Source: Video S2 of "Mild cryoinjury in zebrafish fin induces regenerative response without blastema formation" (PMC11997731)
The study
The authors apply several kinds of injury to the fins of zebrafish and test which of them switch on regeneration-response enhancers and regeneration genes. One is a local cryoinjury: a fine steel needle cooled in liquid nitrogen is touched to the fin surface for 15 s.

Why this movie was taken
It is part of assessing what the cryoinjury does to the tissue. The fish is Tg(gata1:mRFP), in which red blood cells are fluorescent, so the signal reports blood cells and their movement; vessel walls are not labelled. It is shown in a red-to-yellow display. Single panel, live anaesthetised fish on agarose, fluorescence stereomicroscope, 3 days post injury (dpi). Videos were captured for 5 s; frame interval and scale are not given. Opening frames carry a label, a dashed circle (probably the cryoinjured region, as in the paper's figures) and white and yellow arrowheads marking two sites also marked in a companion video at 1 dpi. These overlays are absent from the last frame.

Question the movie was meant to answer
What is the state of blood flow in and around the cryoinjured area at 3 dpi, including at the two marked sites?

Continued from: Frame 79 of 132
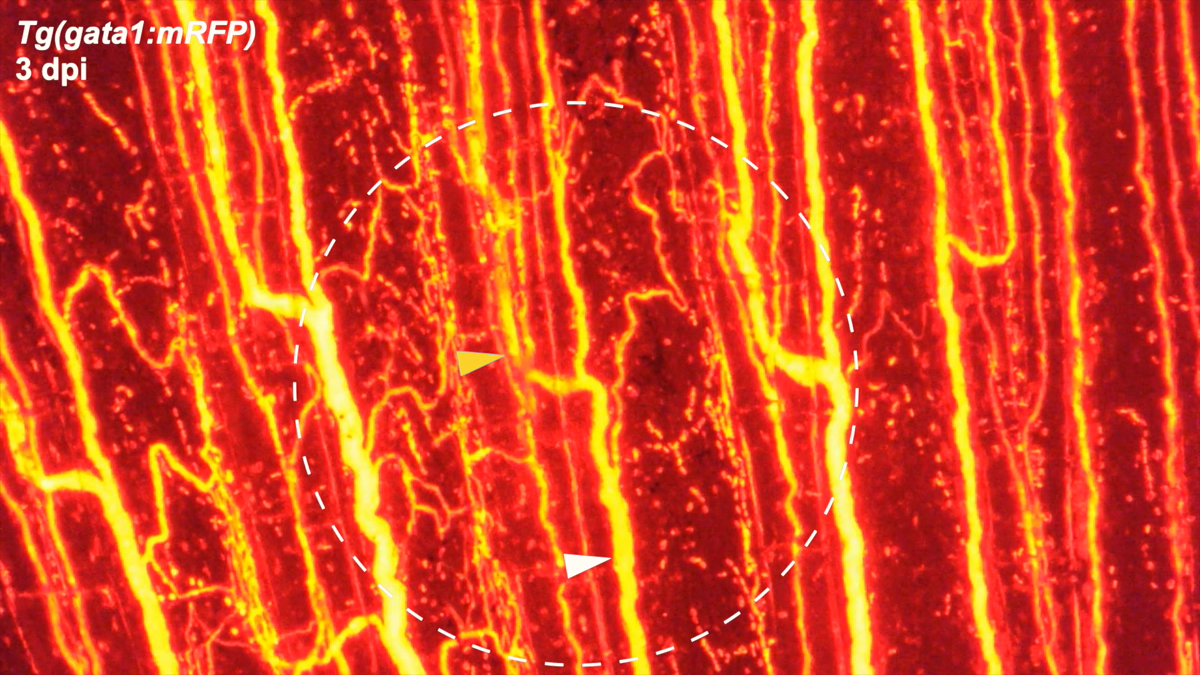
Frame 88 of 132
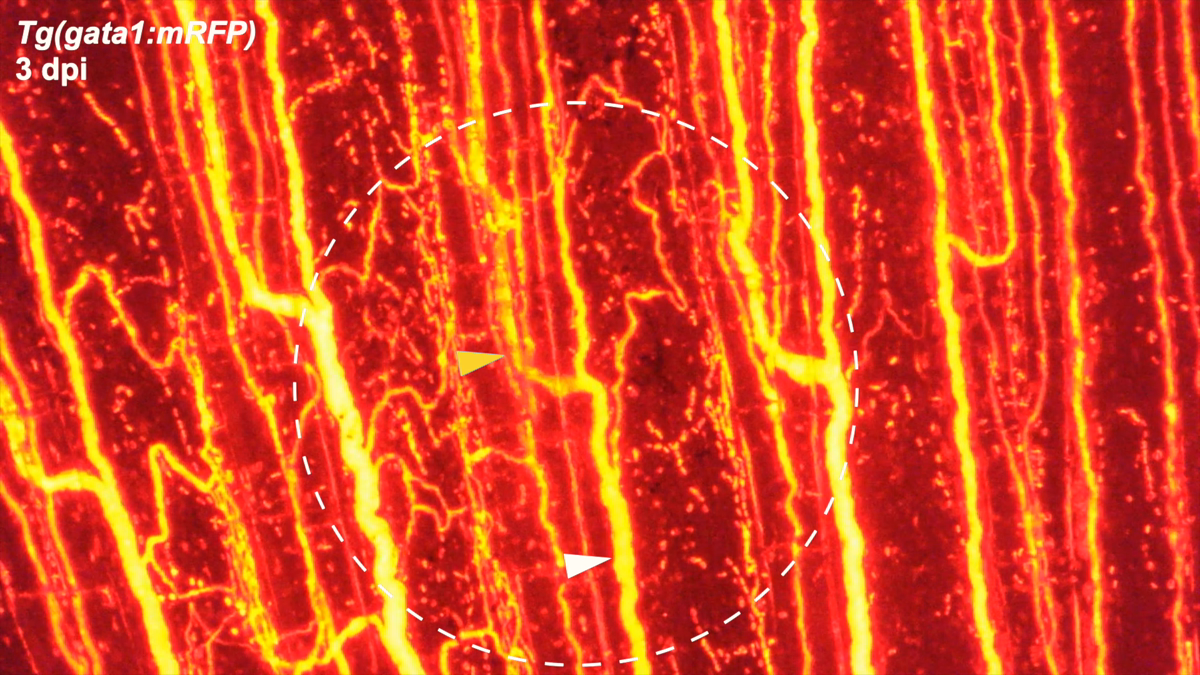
Red cells begin another visible passage through the bridge between the marked sites. The column thins at the yellow end first, and the sparse stretch then spreads toward the middle of the bridge while the trunks stay full. This repeats the order seen in the opening second, so plasma-rich stretches are being carried from the yellow-arrowhead vessel toward the white-arrowhead trunk, and a fixed clot does not explain the taper.

Red cells keep the arched capillary beside the patch filled over this interval (about a third of a second, if the full 5 s is shown). The row stays faint and smooth around the low bend, and only its limb beside the neighbouring ray flickers, so cells are probably following one another closely enough to blur together. Supply to this capillary therefore varies between sparse and steady.

Inside the circle, single cells continue filing toward the fin base beside the white arrowhead's ray. Most scattered cells still hold their places.

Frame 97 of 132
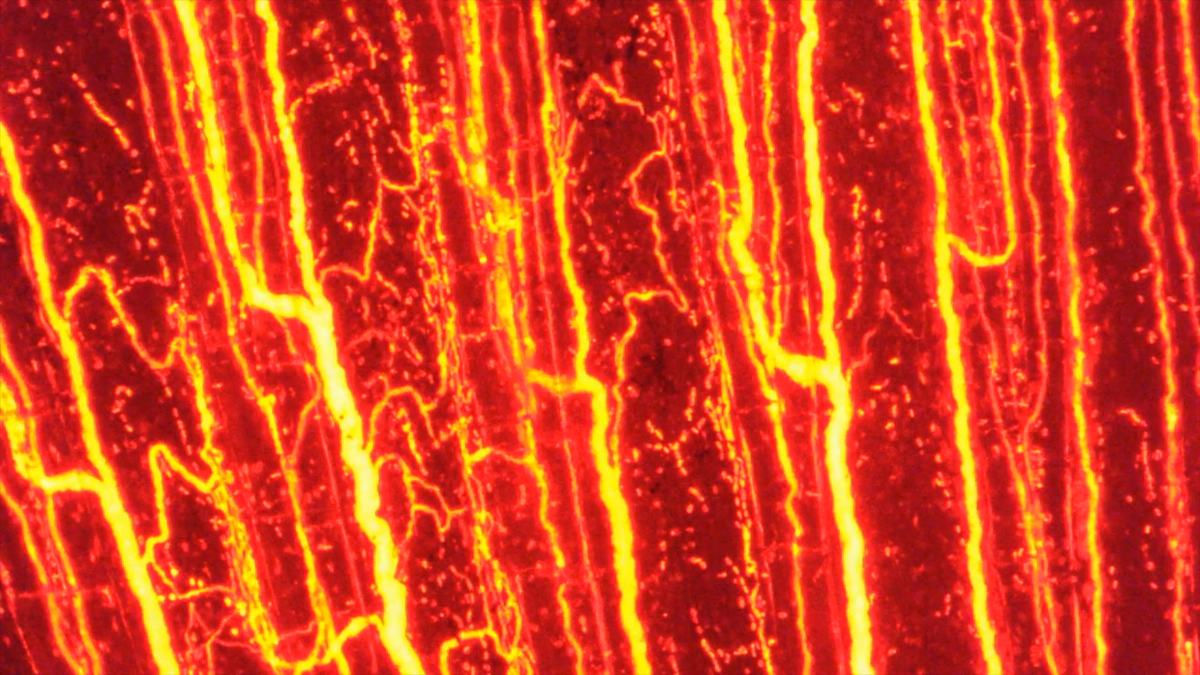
Red cells continue through the marked route, and the sparse stretch in the bridge moves into the half nearer the white-arrowhead trunk. With the overlays now gone, the site of the yellow arrowhead is easier to see. There the column descending along the ray meets the bridge, dimmed a little at the junction but not interrupted, and it continues into the trunk at the former white arrowhead. The bridge looks slimmer because fewer cells are passing; no site of blockage shows along this route, and the travelling change is direct evidence of flow.

In the arched capillary beside the patch, the limb beside the neighbouring ray fades first, and a break opens on the arm nearer the circle, so the train is becoming more spaced. Inside the circle, single cells keep their course toward the fin base in the capillary beside the formerly white-marked trunk. Most scattered cells between the rays still hold their places, so they remain apart from this stream.

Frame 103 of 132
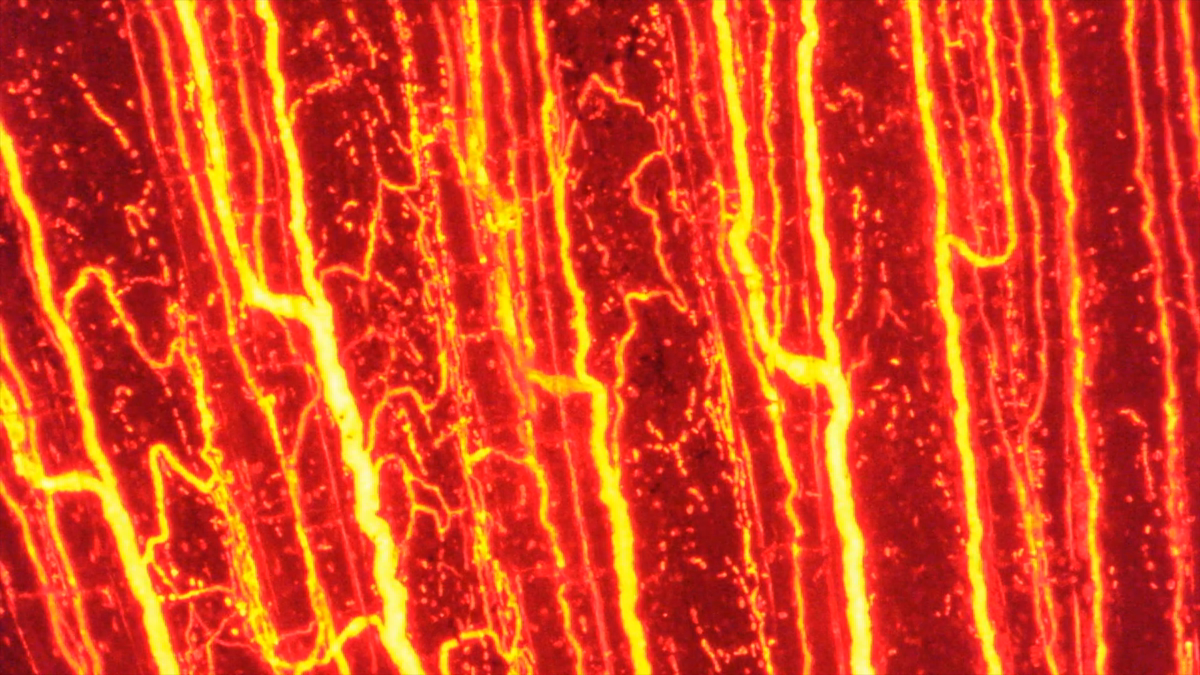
Red cells are thinning out again in the arched capillary just outside the injured patch. The limb beside the neighbouring ray and the low bend clear first, the tail climbs toward the top of the arch, and the break on the inner arm moves toward the trunk at the circle's edge. Scattered cells nearby keep their places and remain distinct, so lost focus is unlikely. Clearing in this order is what the tail of an inward-moving train should do, with plasma following it.

In the outermost visible ray, well away from the patch, a faint cell-poor stretch runs tipward along a fine vessel, as expected in an artery or its branch. Uneven packing of cells is therefore not confined to the injured tissue.

Inside the circle, the bridge between the formerly marked sites is still less evenly filled, as the sparse stretch leaves it for the trunk. Single cells keep filing toward the fin base in the capillary alongside. The marked route therefore remains perfused.

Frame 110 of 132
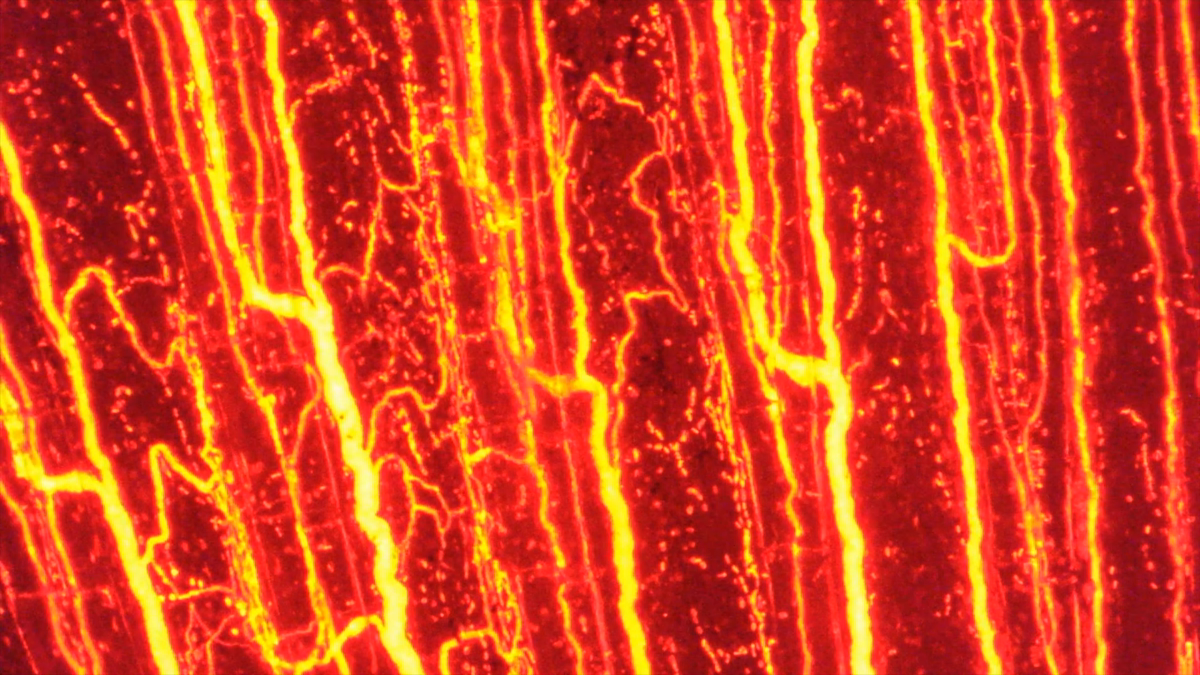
Red cells begin to re-enter the arched capillary beside the injured patch. A short row comes down beside the neighbouring ray, while the pieces of the last train slide over the top of the arch and down its inner arm (about a quarter of a second in all, if the full 5 s is shown). The middle is still sparse and probably holds plasma with few cells. Since cells move at both ends, flow has not stopped, and this gap need not mean closure.

In the outermost visible ray, the faint cell-poor stretch runs on toward the tip and leaves view, and a clearer one starts to enter from the base side. Far from the injury, then, one fine vessel also receives its cells unevenly.

Inside the circle, the bridge between the formerly marked sites looks fuller again as a better-packed column follows the sparse stretch. Large vessels in and beside the patch stay full, and single cells keep moving in the nearby capillary. Most scattered cells do not travel.

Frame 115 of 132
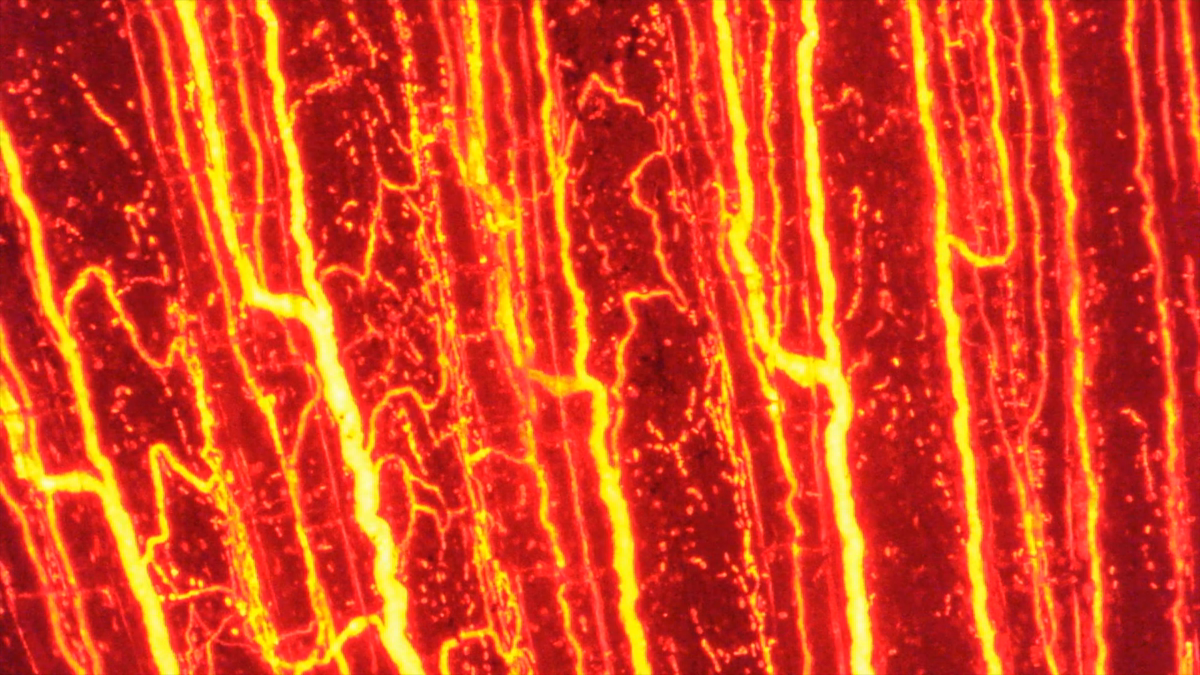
Red cells are clearing from a fine vessel in the outermost visible ray, well away from the injured patch. The end of their row nearer the fin base retreats toward the tip over about 0.2 s (if the full 5 s is shown), while the larger vessel beside it stays full and equally sharp. This is probably the tail of a train of cells moving tipward, followed by plasma, since the vessel itself is unlikely to have closed that fast. Uneven red-cell supply therefore also occurs far from the cryoinjury, so the trains in the arched capillary need not be caused by freezing.

In that capillary, the short row slides down beside the neighbouring ray to the low bend, and an older piece moves down the inner arm toward the trunk at the circle's edge. Inside the circle, the bridge between the formerly marked sites thins at its yellow end once more as another sparse stretch enters it. The trunks stay filled, and the marked route continues to carry cells.

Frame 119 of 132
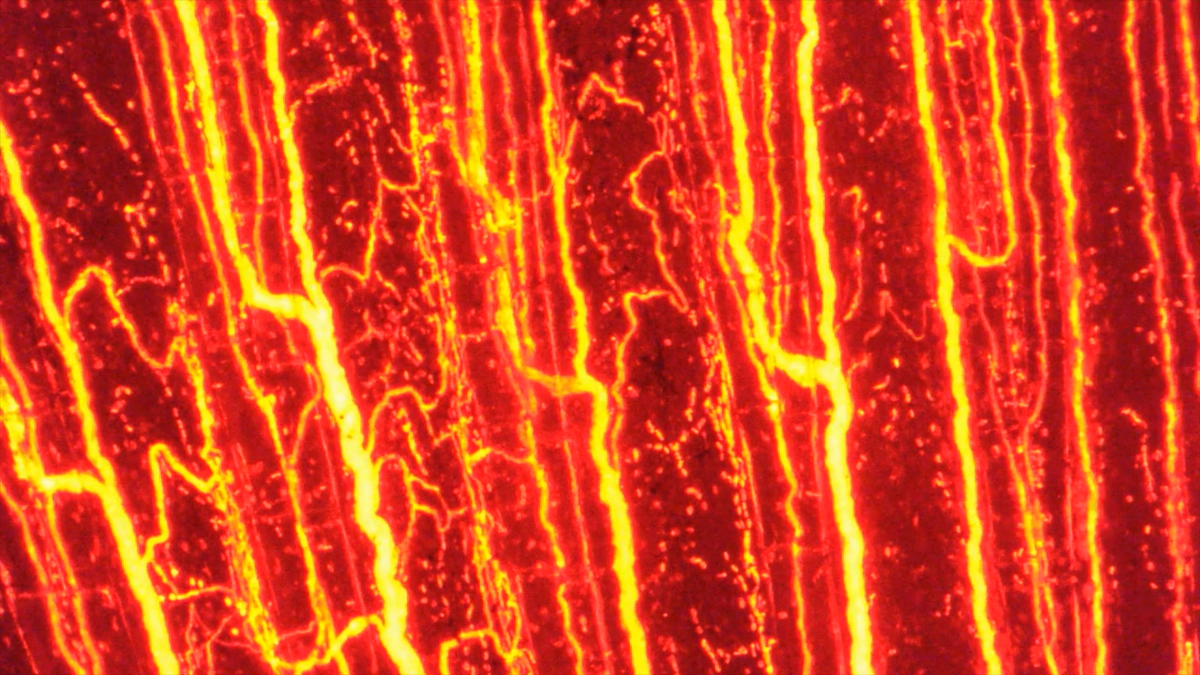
Red cells in the fine vessel of the outermost visible ray are moving toward the fin tip. The row ahead continues to withdraw tipward while the row behind advances the same way, carrying the gap between them along over about 0.15 s (if the full 5 s is shown). Cells merely thinning out in place would not carry a gap along. Tipward travel suits an artery or its branch.

Beside the injured patch, the arched capillary is refilling from the neighbouring ray. Cells round the low bend first, and only then does the row join the arch.

A row of grains alongside the trunk at the circle's edge, still until now, begins to move: its hooked tipward end lengthens toward the trunk and its separate grains blur together. These cells had therefore been stalled in a vessel rather than leaked, and cells can restart after more than 4 s at rest.

Inside the circle, the sparse stretch is crossing the bridge toward the formerly white-marked trunk, so blood still flows along that route.

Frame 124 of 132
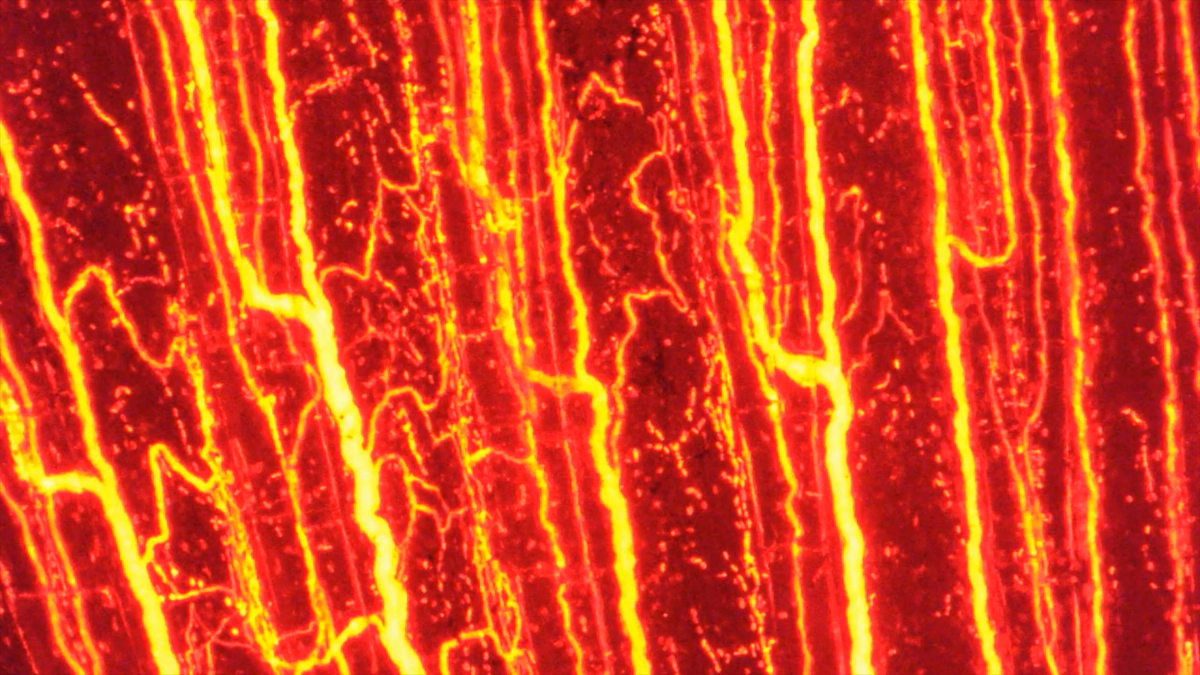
Red cells are crossing the arched capillary toward the trunk at the edge of the injured patch, from the neighbouring ray. The row that rounded the low bend now runs over the top of the arch and down its near side to the short stub on that trunk, while the limb beside the neighbouring ray begins to fade (about 0.2 s in all, if the full 5 s is shown). Filling and fading in the same order show one train passing through.

The formerly still row alongside that trunk keeps moving. Its hooked end extends farther toward the trunk, and a gap opens in its middle as cells leave, so this vessel is again carrying cells, whatever had held them.

In the outermost visible ray, the plasma gap keeps moving tipward as the row behind it advances, confirming flow in that fine vessel.

Inside the circle, the sparse stretch spreads along the bridge toward the formerly white-marked trunk, and single cells still file through the capillary beside it. Most scattered cells hold their places.

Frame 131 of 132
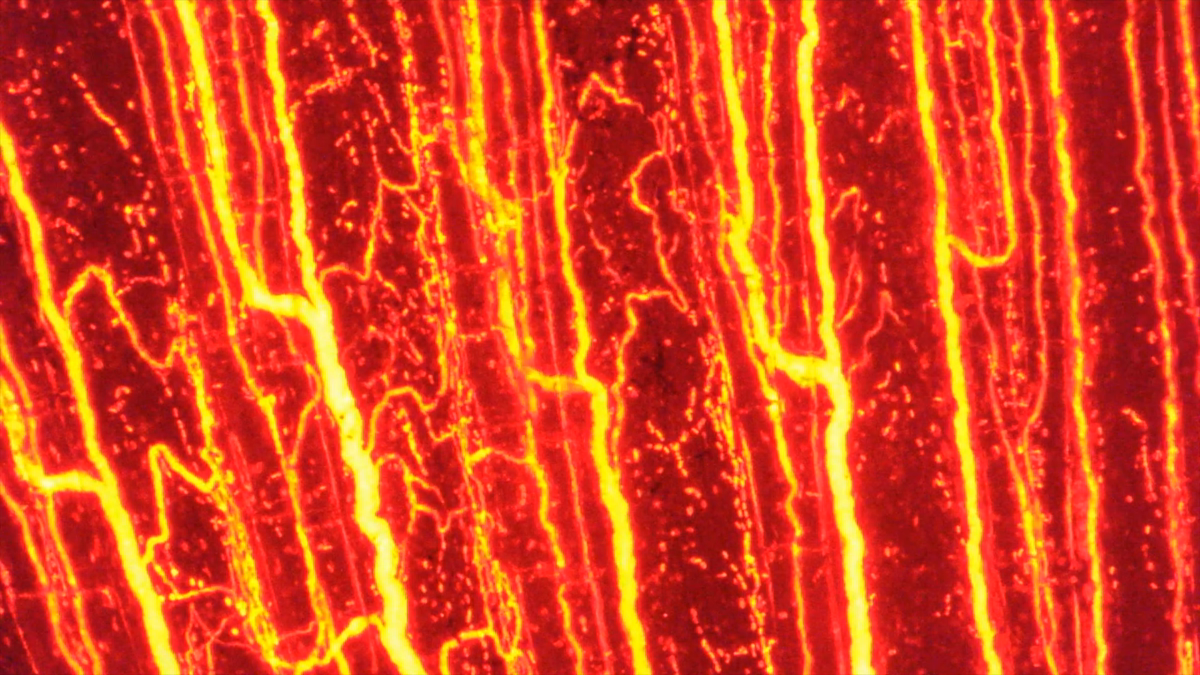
Red cells finish crossing the arched capillary toward the trunk at the edge of the injured patch. The limb nearer the neighbouring ray, including its low bend, empties back to a stub, while cells trace the top of the arch and its near side down to the trunk (about 0.25 s if the full 5 s is shown). The row joins the short stub on that trunk, so it very probably drains there.

In the recently restarted vessel alongside the trunk, the hooked end lies longer against it, the middle stays almost clear, and a second fine row grows tipward from the base end. New cells are probably following those released.

In the outermost visible ray, the row behind the plasma gap reaches the tipward limit of view, completing its refilling.

Inside the presumed injury circle, the route through both formerly marked sites stays full and connected, without pooling, as sparse and dense stretches pass through it and single cells file through nearby capillaries. At 3 dpi this tissue is therefore perfused. Most scattered cells never travelled, consistent with stalling or leakage.

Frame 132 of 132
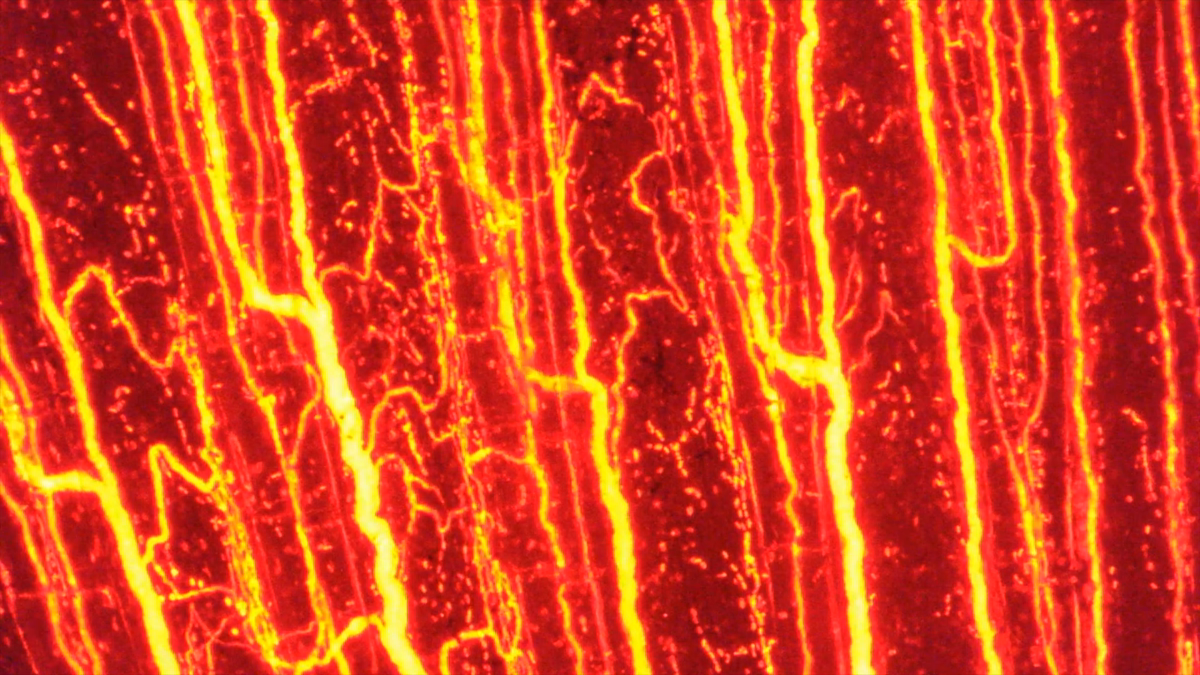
Red cells show no visible change over this last single-frame step. The large vessels, the bridge between the formerly marked sites and the scattered cells look the same, and so do the fine vessels that were moving a moment ago. In this recording moving cells advance only every two or three frames, so these last two frames probably hold the same exposure, and the stillness says nothing about flow.

The movie therefore ends with red cells filling a continuous route through both marked sites at 3 dpi, with no visible blockage. Sparse stretches have crossed the bridge from the yellow site to the white-arrowhead trunk, and single cells have filed through capillaries inside the presumed injury circle, so perfusion there is shown directly. Most scattered cells cannot be assigned to stalled capillaries or leakage without a vessel-wall label, although one row beside the patch restarted and so was stalled inside a vessel. Their presence outside the circle still argues against blaming freezing alone.

